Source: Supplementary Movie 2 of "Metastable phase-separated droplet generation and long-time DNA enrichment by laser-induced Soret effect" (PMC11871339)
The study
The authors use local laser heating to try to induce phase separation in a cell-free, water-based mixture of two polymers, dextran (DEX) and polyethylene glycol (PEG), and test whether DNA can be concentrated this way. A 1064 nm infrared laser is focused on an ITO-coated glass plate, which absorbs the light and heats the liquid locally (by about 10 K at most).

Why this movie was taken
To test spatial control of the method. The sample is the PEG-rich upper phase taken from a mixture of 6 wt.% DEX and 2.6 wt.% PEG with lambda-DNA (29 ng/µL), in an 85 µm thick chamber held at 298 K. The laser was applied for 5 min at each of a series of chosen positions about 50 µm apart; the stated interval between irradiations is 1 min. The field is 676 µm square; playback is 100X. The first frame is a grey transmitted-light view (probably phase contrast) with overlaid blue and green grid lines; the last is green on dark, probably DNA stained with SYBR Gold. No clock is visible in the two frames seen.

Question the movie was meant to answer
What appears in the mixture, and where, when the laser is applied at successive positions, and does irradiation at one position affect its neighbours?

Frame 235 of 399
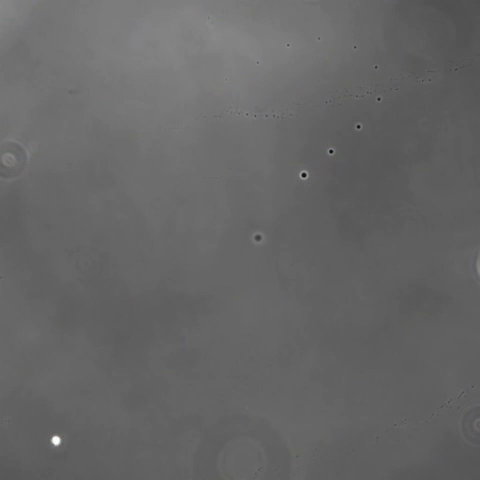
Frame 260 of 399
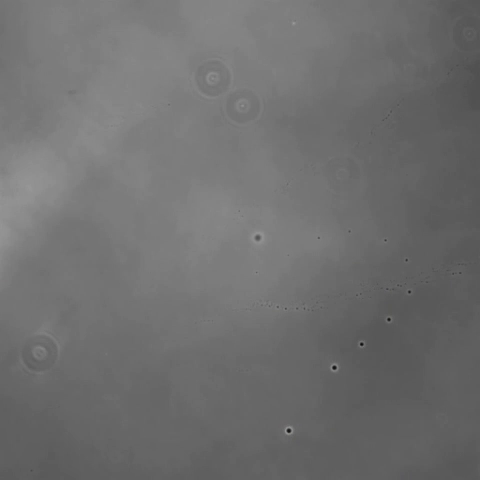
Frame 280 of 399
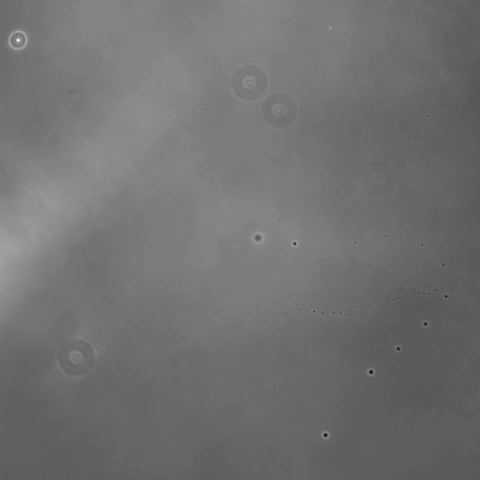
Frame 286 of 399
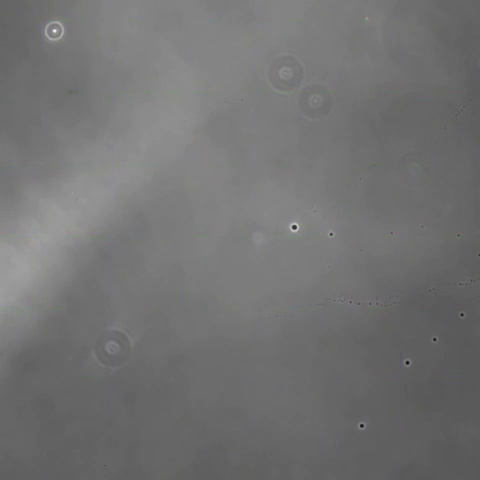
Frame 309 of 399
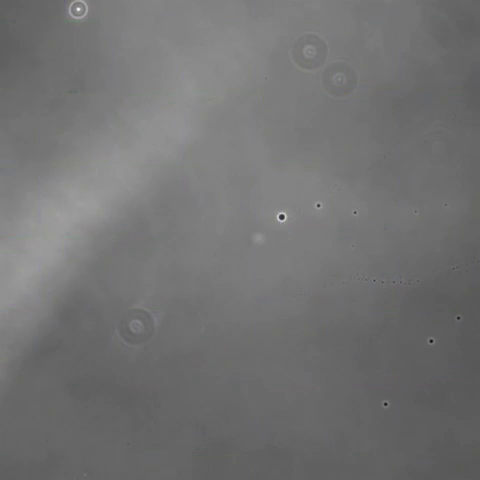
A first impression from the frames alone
A nearby hot spot appears to speed the shrinkage of the droplet just left, so that older droplets outlast younger ones. Seen: the ninth and tenth lost only about a quarter of their volume in the next round, while most closely followed droplets lost two-thirds or more. By frames 286-309 the older ninth and tenth look larger and darker than the younger eleventh. Size therefore does not follow age alone. Inference: the new hot spot may draw dextran from a shared supply or warm its neighbour toward mixing. Heat gradients settle in seconds but polymer gradients over 50 µm take minutes, so timing could separate these. Only two droplets had a distant follow-up.

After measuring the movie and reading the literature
A nearby laser spot shrinks the neighbouring droplet
In one movie, all 13 dextran droplets whose next laser spot fell 40-59 µm away shrank fast while that spot was on and slowed sharply once it ended, while the two whose next spot was over 100 µm away shrank slowly.

Three tests this claim needs cannot be run here: a droplet of this sample left unexposed, a second exposure too short to make a droplet, and dextran measured around the neighbour. Only two droplets had a distant follow-up. The evidence is one movie.

A laser spot heats a dextran/PEG mixture poised on its phase boundary; dextran gathers at the heat and a droplet remains. Seventeen were written in turn. The first reader noticed that two droplets followed by distant exposures outlasted a younger one. That holds. I registered the stage, tracked each droplet, and read laser-on periods from the bright spot. In the next exposure, 13 of 13 droplets with a spot 40-59 µm away kept 43-62% of their integrated contrast; the ninth (110 µm) kept 79% and the tenth (274 µm) 83%; diameter cubed agrees. The quoted 'two-thirds' loss is high. Around frame 300 the ninth and tenth have over twice the contrast of the younger eleventh.

Timing carries the causal argument. Near droplets speed up about five-fold within three frames (about 40 s) of laser-on, and slow sharply when that exposure ends, 13 of 13 (p=0.0002); the two far droplets show no step. The slow window mostly includes the next, more distant exposure; in the short dark gap alone 10 of 11 are slow and one is not. When exposure 11 returned to 50 µm from the old first droplet, its contrast halved, then partly rebounded: the largest fall of 71 pairs, but one faint droplet.

Some measurements do not fit a simple distance law. The droplet at 69 µm is intermediate in loss but not in late rate. Later rounds show no distance trend, and the ninth and tenth then shrink faster than most. Near rates already decline during the exposure.

By eye, the paper's isolated undiluted droplet loses about 20% of its volume in 7-8 min (Fig 2e), like the two far droplets. A few percent dilution speeds shrinkage, so I infer that Soret transport lowers dextran around the neighbour. This is untested, and Fig 1 shows no depletion ring. Warming alone is disfavoured, since droplets survive bulk heating; agitation is not excluded.

The authors discuss formation of neighbours, not their shrinkage, and report disappearance only on direct irradiation. Fig 7, the one patterning figure, is an endpoint. Eight searches found no match, but the cited Soret papers were not read. What is left as new is the loss at 40-59 µm, timed to the exposure. The decisive test is dextran fluorescence at 25-200 µm during a second exposure.

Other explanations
Not caused by the nearby spot (about 10% together):
1. Early relaxation by age or size. Against: D9/D10 are age-matched and start at similar size; slowing coincides with the end of near heating in 13/13. For: rates already decline within the exposure, and all near droplets but D1 were tested only when young.
2. Optical or focus artefact. Against: minimum depth hardly changes while diameter falls, and loss mostly persists. For: a small rebound follows laser-off; the SI says whole-cell heating lowers contrast reversibly.
3. Position in the chamber (D9, D10 adjacent in time and the lowest written). Against: does not explain the on/off timing. For: only two far droplets, not randomised.

Caused by the spot, other mechanism (about 25% together):
4. Warming itself. Against: phase diagram unchanged over 293-363 K; droplets survive bulk heating.
5. Passive competition with the growing droplet. Against: slowing at laser-off while the new droplet persists.
6. Flow or agitation, as proposed by the authors for direct hits (Movie 4). Against: shift toward the spot is within about 0.6 µm in 14 of 16 (D2 +1.0, D1 +3.8 from a registration error; D11 moved 1.5 µm away; so 13 of 16 if all three are excluded); authors call convection negligible. Not excluded.

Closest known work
Nearest opened: PMC11871339 (source paper). Same: isolated shrinkage, faster shrinkage on dilution, disappearance under direct irradiation. Left as new: shrinkage of a droplet 40-59 µm from the spot, timed to that exposure.
PMC11082165 (Nat Commun 2024; passages read): gradients move and dissolve condensates. Differs: chemical gradients, protein droplets, motion as readout.
PMC13261097 (abstract opening only): an ionic-liquid microdroplet shrinks when its own trap power falls; no neighbour.
PMC4390863 (abstract opening only): DEX/PEG/DNA droplets fused by tweezers; no heating at a distance.
Eight searches found no match. The Soret papers cited by the authors (Delville, Voit) were not read, so absence from print is not proven.

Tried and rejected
- Registration failed at frames 27-51; D1 re-anchored by hand, so its 3.8 µm move is unreliable.
- A graded distance law: D16 (69 µm) is intermediate in fraction kept but not in late rate; later rounds show no distance trend. Dropped.
- 'Stops in darkness': the gap is too short and noisy (10 of 11 slow, D7 not). Narrowed to 'slows when near heating ends'.
- D2 at 86 µm as a second old-droplet test: not distinguishable.
- Fig 7 sizes as a test of the two added droplets: saturated, no time base.
- Movies 1, 3, 4 as controls: too brief after laser-off, 1X, direct hit.
- Most grid-overlay frames and the frame-165 brightness change were excluded from slopes or handled by local background; the first-round V medians did not exclude grid frames.

